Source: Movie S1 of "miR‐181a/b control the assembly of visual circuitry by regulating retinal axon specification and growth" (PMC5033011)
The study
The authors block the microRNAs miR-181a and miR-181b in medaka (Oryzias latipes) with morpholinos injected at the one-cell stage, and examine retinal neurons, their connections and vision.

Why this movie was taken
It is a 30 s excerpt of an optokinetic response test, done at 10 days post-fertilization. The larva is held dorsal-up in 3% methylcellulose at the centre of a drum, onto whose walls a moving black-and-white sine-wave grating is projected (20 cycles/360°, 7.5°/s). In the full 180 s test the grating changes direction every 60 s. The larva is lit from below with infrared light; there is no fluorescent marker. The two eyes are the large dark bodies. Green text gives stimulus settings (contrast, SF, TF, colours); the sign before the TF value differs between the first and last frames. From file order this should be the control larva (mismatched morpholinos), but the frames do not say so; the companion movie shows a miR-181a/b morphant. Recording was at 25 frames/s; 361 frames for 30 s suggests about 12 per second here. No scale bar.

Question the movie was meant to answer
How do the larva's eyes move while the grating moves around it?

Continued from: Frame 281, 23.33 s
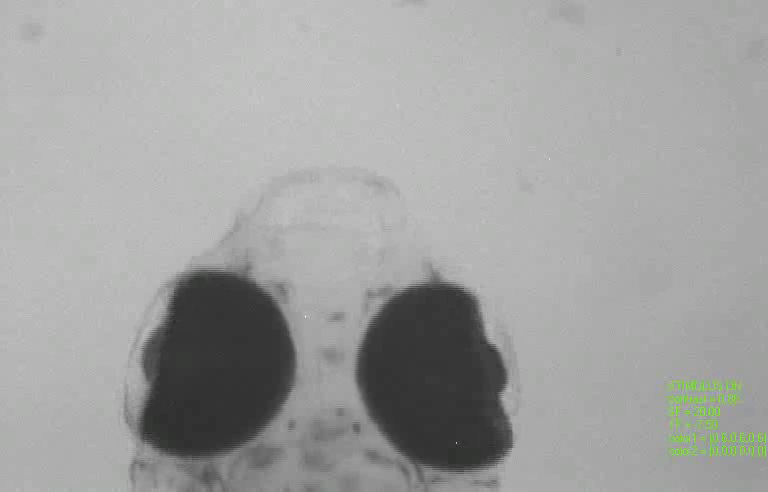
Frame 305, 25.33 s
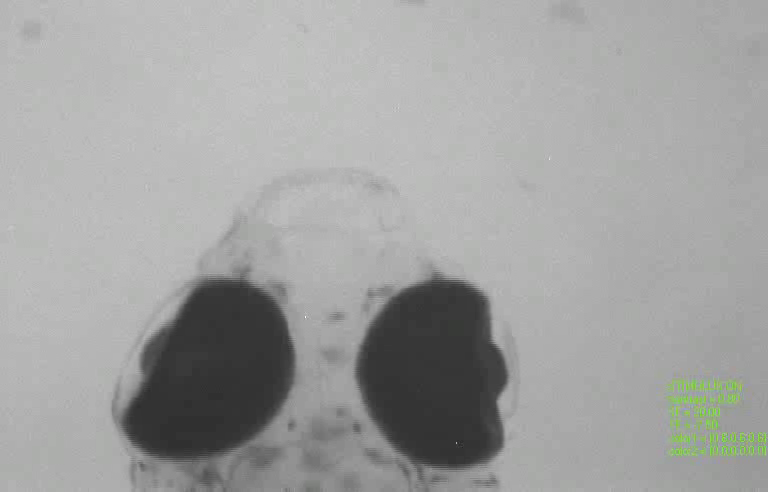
The larva is in its sixth rightward slow phase since the grating reversed, and no quick phase interrupts it. The left eye turns noseward by about 13° and the right tailward by roughly 8°, while the head stays still. The left eye's average, about 7°/s, is close to the grating's 7.5°/s, so its retinal motion drive remains strong.

Both eyes stay within a degree of their 23.33 s pose until 23.67 s, so that reset was complete. The left eye speeds up after about 23.9 s and then turns at roughly 8°/s. This slow start lasts about 0.5–0.6 s, similar to the one after the 20.0 s reset, so slip-driven pretectal input to the right abducens nucleus probably takes about that long to recover, although a compression refresh at 24.0 s blurs its end.

The left eye is still about 4° short of its last reset pose. At this speed, either an eccentricity trigger or a 3.3 s timer would predict a quick phase within about the next 1–1.5 s.

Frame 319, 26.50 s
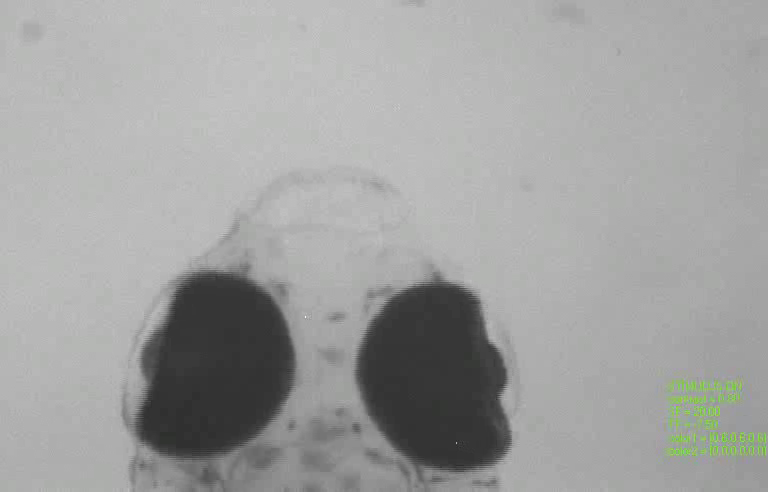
The larva ends its sixth rightward slow phase with the predicted leftward quick phase, its sixth since the grating reversed. Until 26.17 s the left eye turns noseward by another 4–5° and the right tailward by about 9°, so the right eye again makes up its early lag. By 26.33 s the left eye has swung tailward by about 16–19° and the right noseward by roughly 16°, while the head stays still. The left eye's turn is at least about 100°/s, again fitting a left-sided hindbrain burst.

The reset comes about 3.1 s after the last and starts from almost the same pose of both eyes. That suits an eccentricity trigger, but a regular timer fits too.

Both eyes then hold to 26.50 s, consistent with motion drive still rebuilding.

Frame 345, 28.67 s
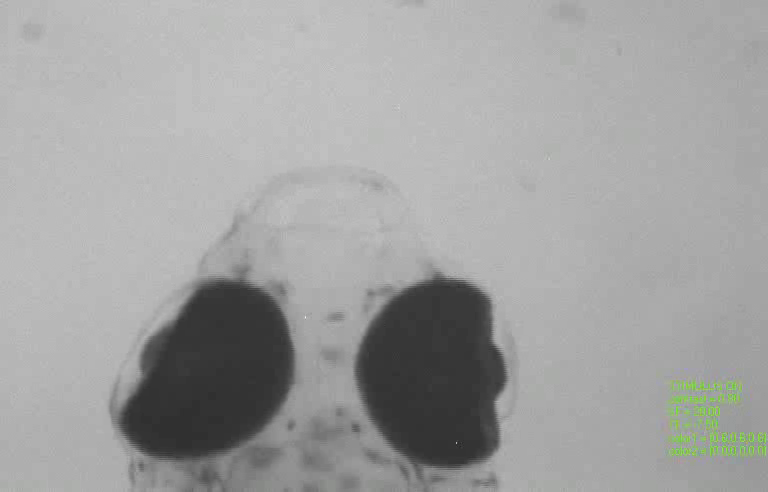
The larva is in its seventh rightward slow phase since the grating reversed, with no quick phase interrupting it. The left eye turns noseward by about 14° and the right tailward by roughly 10°, while the head stays still. The left eye averages about 6–7°/s, slightly below the grating's 7.5°/s and below the roughly 8°/s of its first rightward ramp, while the right eye shows no such decline. Retinal motion drive is therefore still strong near the end of the recording, without clear fatigue of both eyes.

The left eye gains only about a degree by 26.83 s, then speeds up to nearer 8°/s. Counting from its landing, this slow start lasts about 0.5 s, similar to the two previous cycles. That fits slip-driven pretectal input to the right abducens nucleus rebuilding after each burst, although compression makes later progress look stepped.

The left eye is now within a few degrees of its last reset pose, so right abducens neurons are probably near their earlier peak firing and another leftward quick phase may come within about a second.

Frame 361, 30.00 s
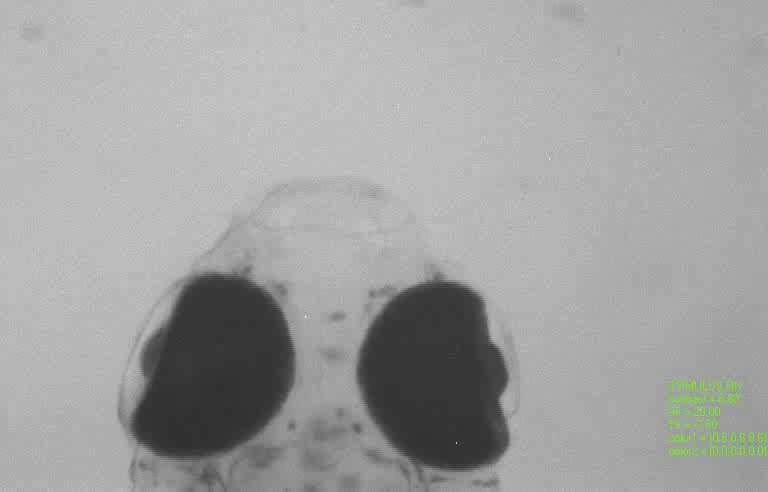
The larva ends its seventh rightward slow phase with another leftward quick phase, its seventh since the grating reversed, and then starts to track again. Until 29.25 s the left eye creeps noseward by about 3° and the right eye tailward by about 7°. By 29.42 s the left eye has swung tailward by about 17° and the right eye noseward by roughly 16°, while the head stays still. The left eye's turn is at least about 100°/s, again fitting a left-sided hindbrain burst.

Both eyes hold only until about 29.5 s; by 30.00 s the left eye has turned noseward by about 3°, near 6°/s, and the right tailward by about 2°. Motion drive to the right abducens nucleus has therefore begun to move the eyes again.

This reset follows the last by about 3 s and has nearly the same size and starting pose, so timing and eccentricity remain equally good explanations.

Overall, the eyes follow the grating in both directions and reset repeatedly, so the retina-to-muscle pathway works in this larva. Any role of miR-181a/b needs the morphant comparison.

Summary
The optokinetic reflex stabilises the visual world on the retina. In fish generally, direction-selective ganglion cell signals reach the pretectum, and brainstem abducens and oculomotor neurons turn both eyes with the pattern until hindbrain bursts reset them. From 0 to about 6.8 s this larva tracked leftward (assuming an unmirrored view), with rightward quick phases near 0.55, 3.05 and 5.4 s; the middle one was about half size in the left eye and smaller still in the right. The readout changed from about 7.00 to −7.50 at 6.33 s, and roughly half a second later both eyes turned around. From then on they tracked rightward, the left eye averaging 6–8°/s per cycle against the grating's 7.5°/s. Seven leftward quick phases of about 16–23° followed, near 10.5, 13.3, 16.5, 19.9, 23.2, 26.3 and 29.3 s. The head stayed still, so the eye muscles turned the eyes. The left eye's ramps slowed slightly over time but the right eye's did not, so shared fatigue is not evident.

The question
Both eyes turn together with the grating in slow phases, then flick back in fast resets, and both movements swap direction when the grating reverses. The movie answers this clearly for qualitative behaviour: the reversal at 6.33–9.83 s, the first reversed reset by 10.67 s, and repeated cycles to 30.00 s show it best. The answer is only partial for precise gain and reset speed, because frame rate and compression limit measurement. The grating itself is out of view, so its direction is inferred from the readout and the eyes. The companion larva, described as a miR-181a/b morphant, also tracks and turns around, but then makes only small flicks and its gaze stays far to the right without full resets. Two larvae alone cannot show what miR-181a/b do.

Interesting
First, the noseward-moving eye leads early in most slow phases, the right eye during leftward and the left eye during rightward tracking, and the other eye usually catches up before the reset. Quick phases are nearly equal in the two eyes, within about 15%. This fits the temporal-to-nasal bias of lateral-eyed animals, also seen in zebrafish larvae (PMC6910917), or a brief convergence after each reset. Confidence is moderate. Stimulating each eye alone in both directions would separate them.

Second, the left eye's landing pose shifts noseward by about 8° between 13.5 and 29.4 s. From 10.7 to 16.6 s the eyes mainly converge; after 16.6 s both land progressively further rightward, by about 9° in the left and 7° in the right. Resets may recentre gaze less completely, or adaptation may shift the null position, as reported after much longer stimulation in zebrafish (PMC6910917). Confidence is moderate for the shift, low for cause. Longer recordings, including darkness afterward, would help.

Third, reversed quick phases recur every 2.8–3.4 s from similar poses, so a timer and an eccentricity trigger fit equally well. The small reset near 3.05 s did not change the 2.4–2.5 s spacing of the first three, which hints at a timing component. Hindbrain neurons that ramp for seconds before a saccade are known in zebrafish (PMC8209155). Confidence is low. Varying grating speed would separate the two, and calcium imaging of hindbrain neurons could locate the trigger.

